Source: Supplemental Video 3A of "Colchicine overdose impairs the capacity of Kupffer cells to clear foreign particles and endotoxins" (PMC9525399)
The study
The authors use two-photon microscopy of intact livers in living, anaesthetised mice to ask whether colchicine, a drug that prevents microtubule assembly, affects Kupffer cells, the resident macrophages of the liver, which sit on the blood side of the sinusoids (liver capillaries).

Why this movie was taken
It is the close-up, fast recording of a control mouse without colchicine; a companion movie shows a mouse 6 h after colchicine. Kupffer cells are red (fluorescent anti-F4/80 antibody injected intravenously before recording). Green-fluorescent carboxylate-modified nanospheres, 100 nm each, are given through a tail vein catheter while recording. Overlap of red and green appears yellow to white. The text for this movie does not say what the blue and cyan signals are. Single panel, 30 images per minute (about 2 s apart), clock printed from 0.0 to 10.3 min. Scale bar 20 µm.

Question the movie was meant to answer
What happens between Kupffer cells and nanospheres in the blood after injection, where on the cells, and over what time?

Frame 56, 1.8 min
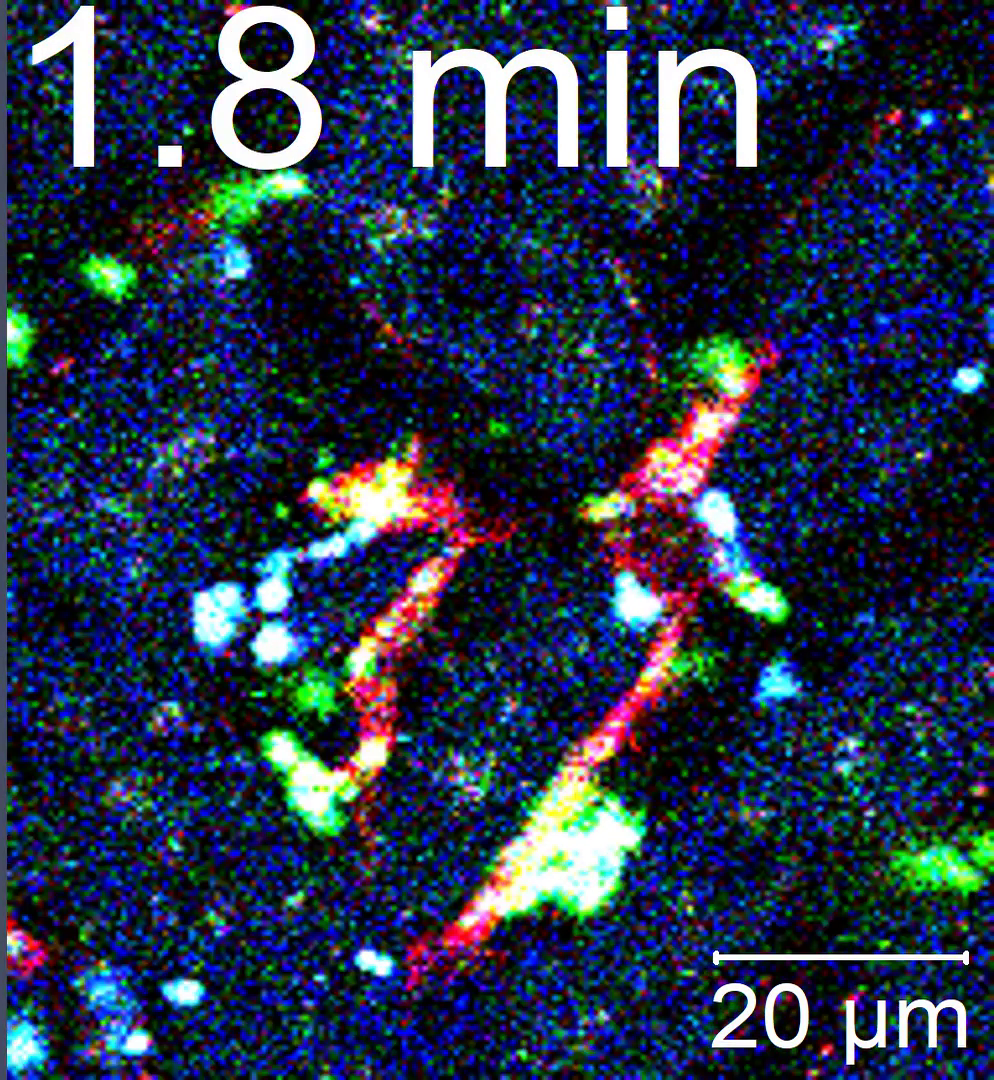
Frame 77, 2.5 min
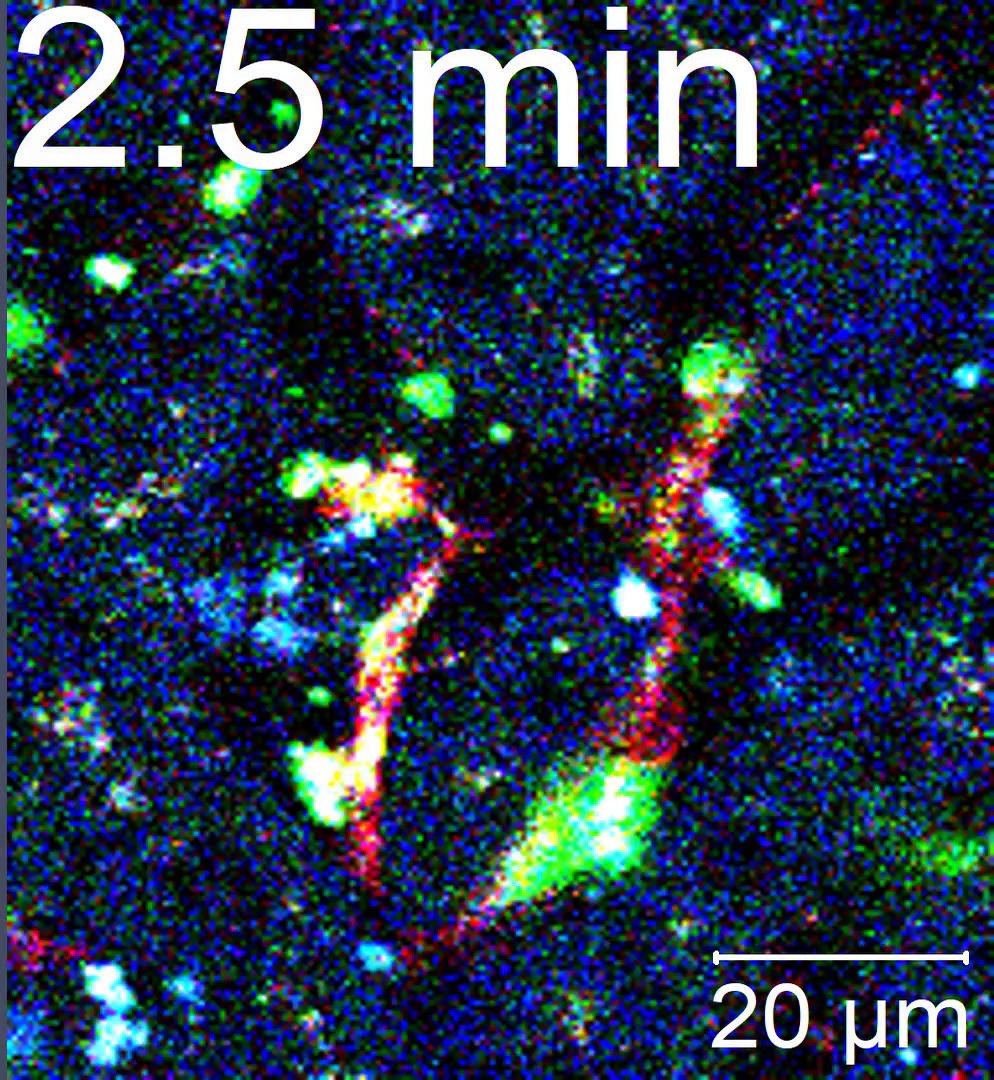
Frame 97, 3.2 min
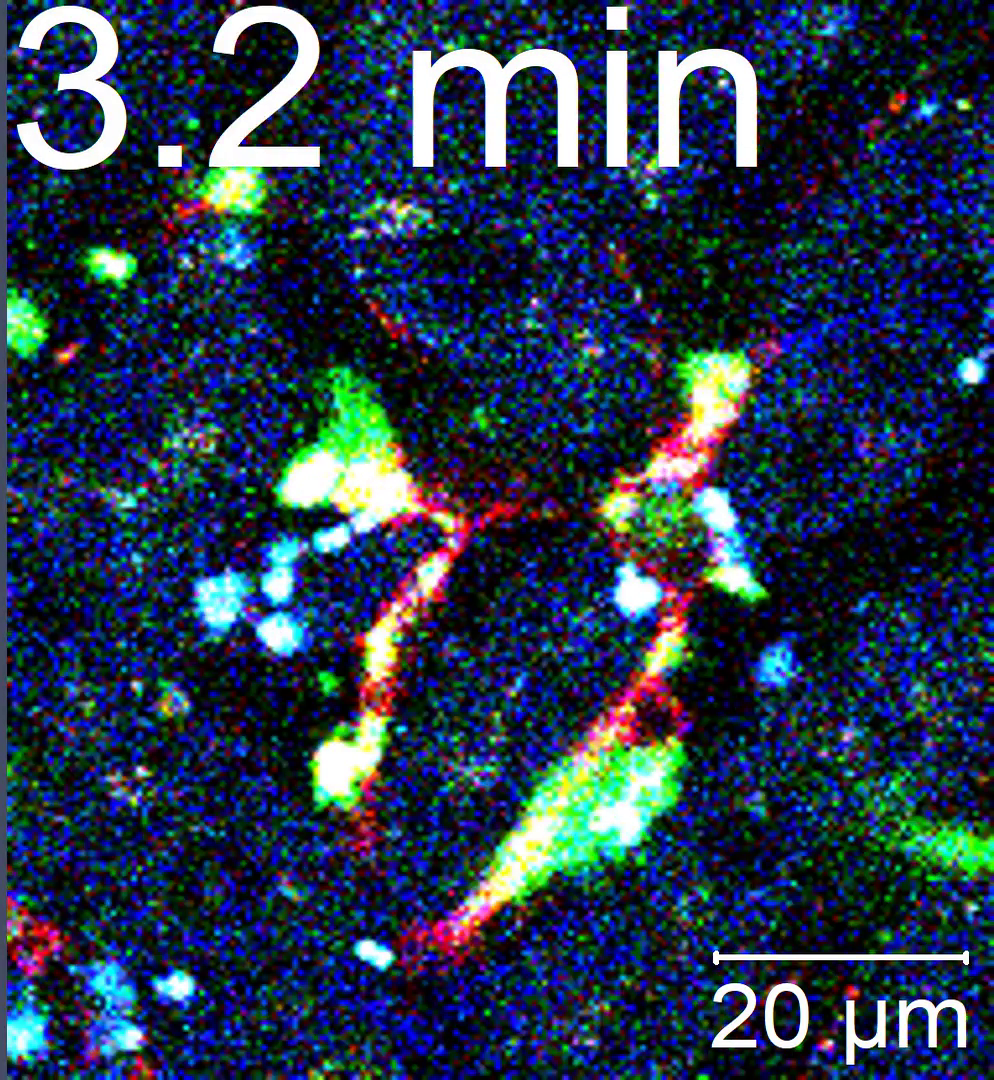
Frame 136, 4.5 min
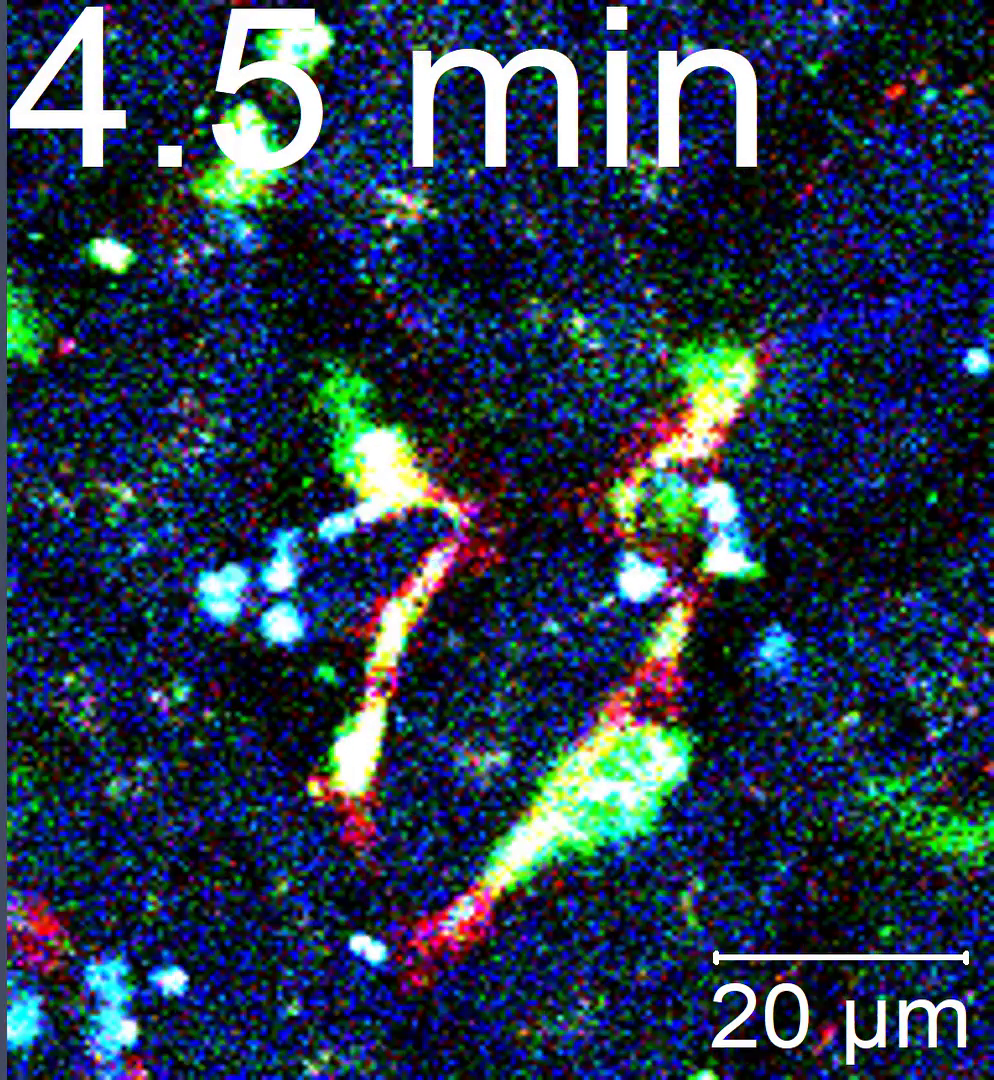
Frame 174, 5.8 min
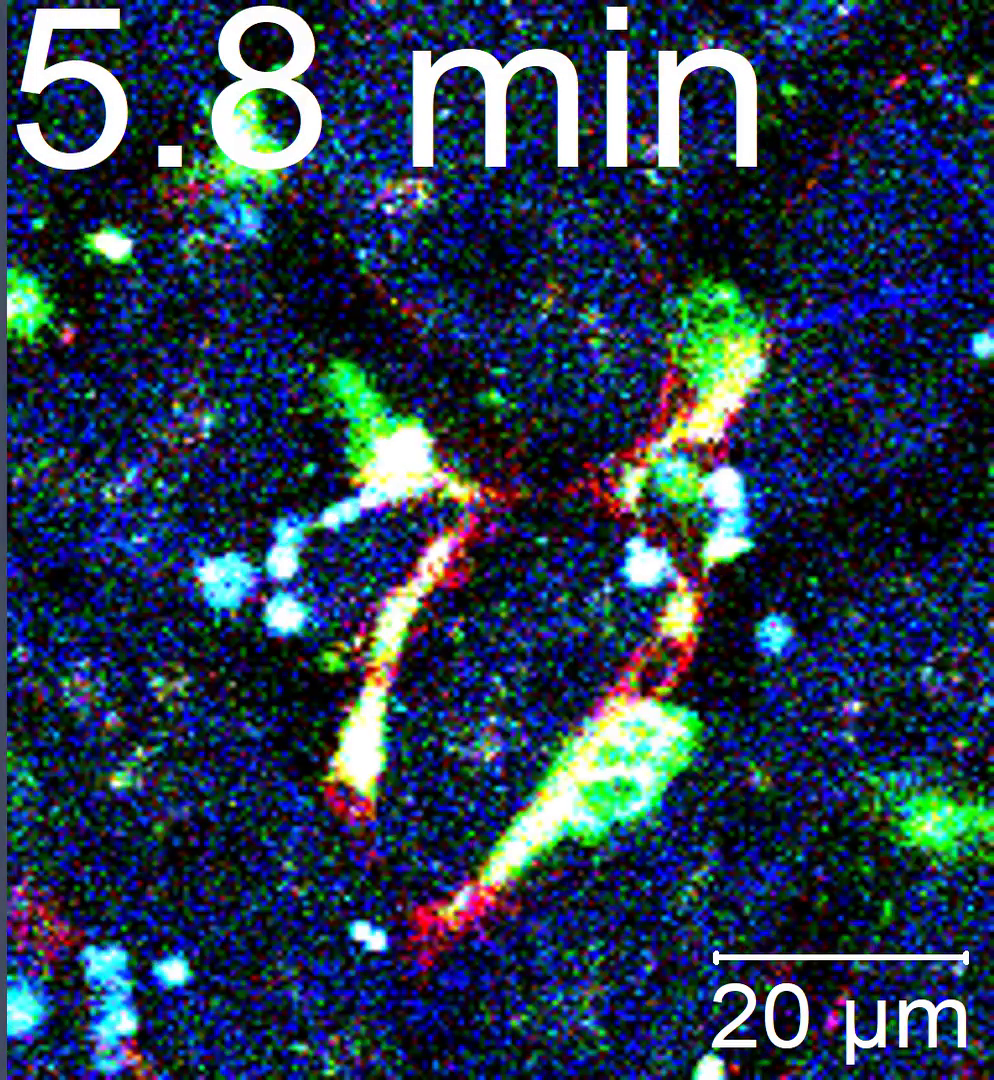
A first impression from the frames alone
A thin projection appears where a stationary off-cell nanosphere speck had been waiting. Frames: a larger, dim nanosphere body sits near this flank at 1.8 min. A small, isolated nanosphere speck is then visible a few micrometres off the shaft in many images from about 2.3 to 5.3 min, in nearly the same place. At 5.6-6.5 min a short side projection carrying F4/80 and nanosphere signal extends from the shaft to about that place. By 7.5 min, with focus back near its earlier depth, the separate speck and the projection are no longer evident. Inference: the macrophage may have sent out a filopodium, touched a wall-bound cluster and retrieved it, so capture would include active reaching as well as passive collision. Established: macrophage filopodia can bind particles and pull them toward the cell body. The earlier notes do not describe this sequence.

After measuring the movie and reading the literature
Liver macrophage reaches a parked particle clump
In one living mouse liver, a clump of nanospheres sat still 2–3 micrometres from a Kupffer cell for over three minutes until a side protrusion of the cell grew to its position; the clump was later gone, but the moment of its loss was out of focus.

What cannot be settled comes first: the film has one optical plane and no membrane or endothelial label, and the moment when the speck disappears (frames 204-222) is out of focus. Contact, wall attachment, uptake and aiming remain untested. The count is one event on one cell.

Kupffer cells are known to catch what flows past, and the source paper reports protrusions seizing moving nanosphere aggregates almost at once, followed by slow internalisation. Here the order is different. A speck about 1.5 µm wide arrests at 2.0 min beside the left cell, having been absent in the frames before. With drift removed, it stays within about 0.3 µm, 2-3 µm from the cell edge, apart from a loss of focus in frames 111-128. Through frame 150 the gap is dark. Red F4/80 signal then crosses it: its weakest point rises from 9-15 to 84 by frames 165-170, while green remains at background and fills in afterwards. That order rules out bleed-through. The extension is greatest at the speck's level, reaching 5.1-5.4 µm from the shaft axis. After focus returns at frame 223 the speck is gone.

The measurements are weaker for retrieval. The speck's outer edge first moves outwards and comes inwards only in frames 201-203, next to the focus step; the centroid shift includes green in the joined process. Red in the gap persists, shortened, to about frame 240, so the projection does not vanish together with the speck, contrary to the first reader. Red gain at the speck on first overlap is small. Loss to the blood, or crossing at another depth, is not excluded.

Nor is the reach shown to be aimed. The same cell makes other side extensions with no followed speck, and scanning protrusions are known. Of three control specks followed, one was met by a new process, one apparently was not, and one sat on a tip process already. The one comparable movie, after colchicine, shows one lasting speck without visible retrieval, too few for a comparison. Other movies opened are too coarse or slow.

Fig. 6, the figure of this experiment, skips the time window. The nearest opened work shows cultured macrophages contacting and lifting surface-bound bacteria. What is left as new is a single in vivo Kupffer-cell example, with its end unseen. Fast z-stacks with membrane and endothelial markers, comparing protrusions at parked clumps and at matched empty wall, would decide.

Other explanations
1. Contact without retrieval: the process reached the speck, which was then lost to the blood or moved out of plane in 204-222 (about 20%). For: the end is unseen, and red remains in the gap without green at 224-240. Against: a green bump on the flank at 223-240, which could be older cargo.
2. No contact: overlap in projection or changing depth (about 20%). For: one plane, focus steps at 111-128 and 204-222, and only small red gain at the speck at first overlap. Against: gradual, local growth and the later rise of R/G to 0.5-0.67.
3. Tethered from the start by a process too thin or too dim (about 15%). For: sudden arrest 2-3 µm from the cell at frame 60. Against: gap red 9-15 through frame 150.
4. Bleed-through: rejected for the gap, as red comes before green.
5. Drift, or the shaft moving to the speck: unlikely as sole cause, since positions are registered and the extension is local. The shaft edge does vary, so my earlier statement that it keeps its distance is withdrawn.
Chance scanning versus aimed reach is a question within the best explanation; the evidence leans to chance.

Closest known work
Nearest opened: PMC3791455. Cultured J774 macrophages contact surface-bound E. coli with filopodia or lamellipodia; filopodial pulling alone did not lift them, a lamellipodium then did. Same: a protrusion meets a resting target. Differs: glass, bacteria, no flow, and detachment was actually seen. Left as new: one in vivo Kupffer-cell example with a nanosphere clump, with retrieval unproven.
PMC9525399 (source, opened): same cell; protrusions capture moving aggregates.
PMC7527534 (opened): Kupffer protrusions scan back and forth; this makes chance meeting ordinary.
PMC13722319 (opened): review; processes extend into the lumen to intercept microbes.
PMC7262594 (abstract only): engulfment modes of fly macrophages.
Filopodia as phagocytic tentacles: recalled only, not found in checks.

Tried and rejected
The first tracker locked on to a cyan droplet and was discarded. Droplet brightness was saturated and useless for depth. A persistent-speck search gave 17 control and 5 colchicine candidates, many of them cell edges or granules; I followed three places in control (one by kymograph, two by strips) and one in colchicine, so no rate can be given. The second control speck shifts and dims late, with red wisps near it and focus changes, so 'not collected' is itself uncertain. Withdrawn from my first draft: that the long process had gone by frame 223, that about 0.6-0.9 µm of inward speck movement is shown, and that the shaft edge keeps its distance.

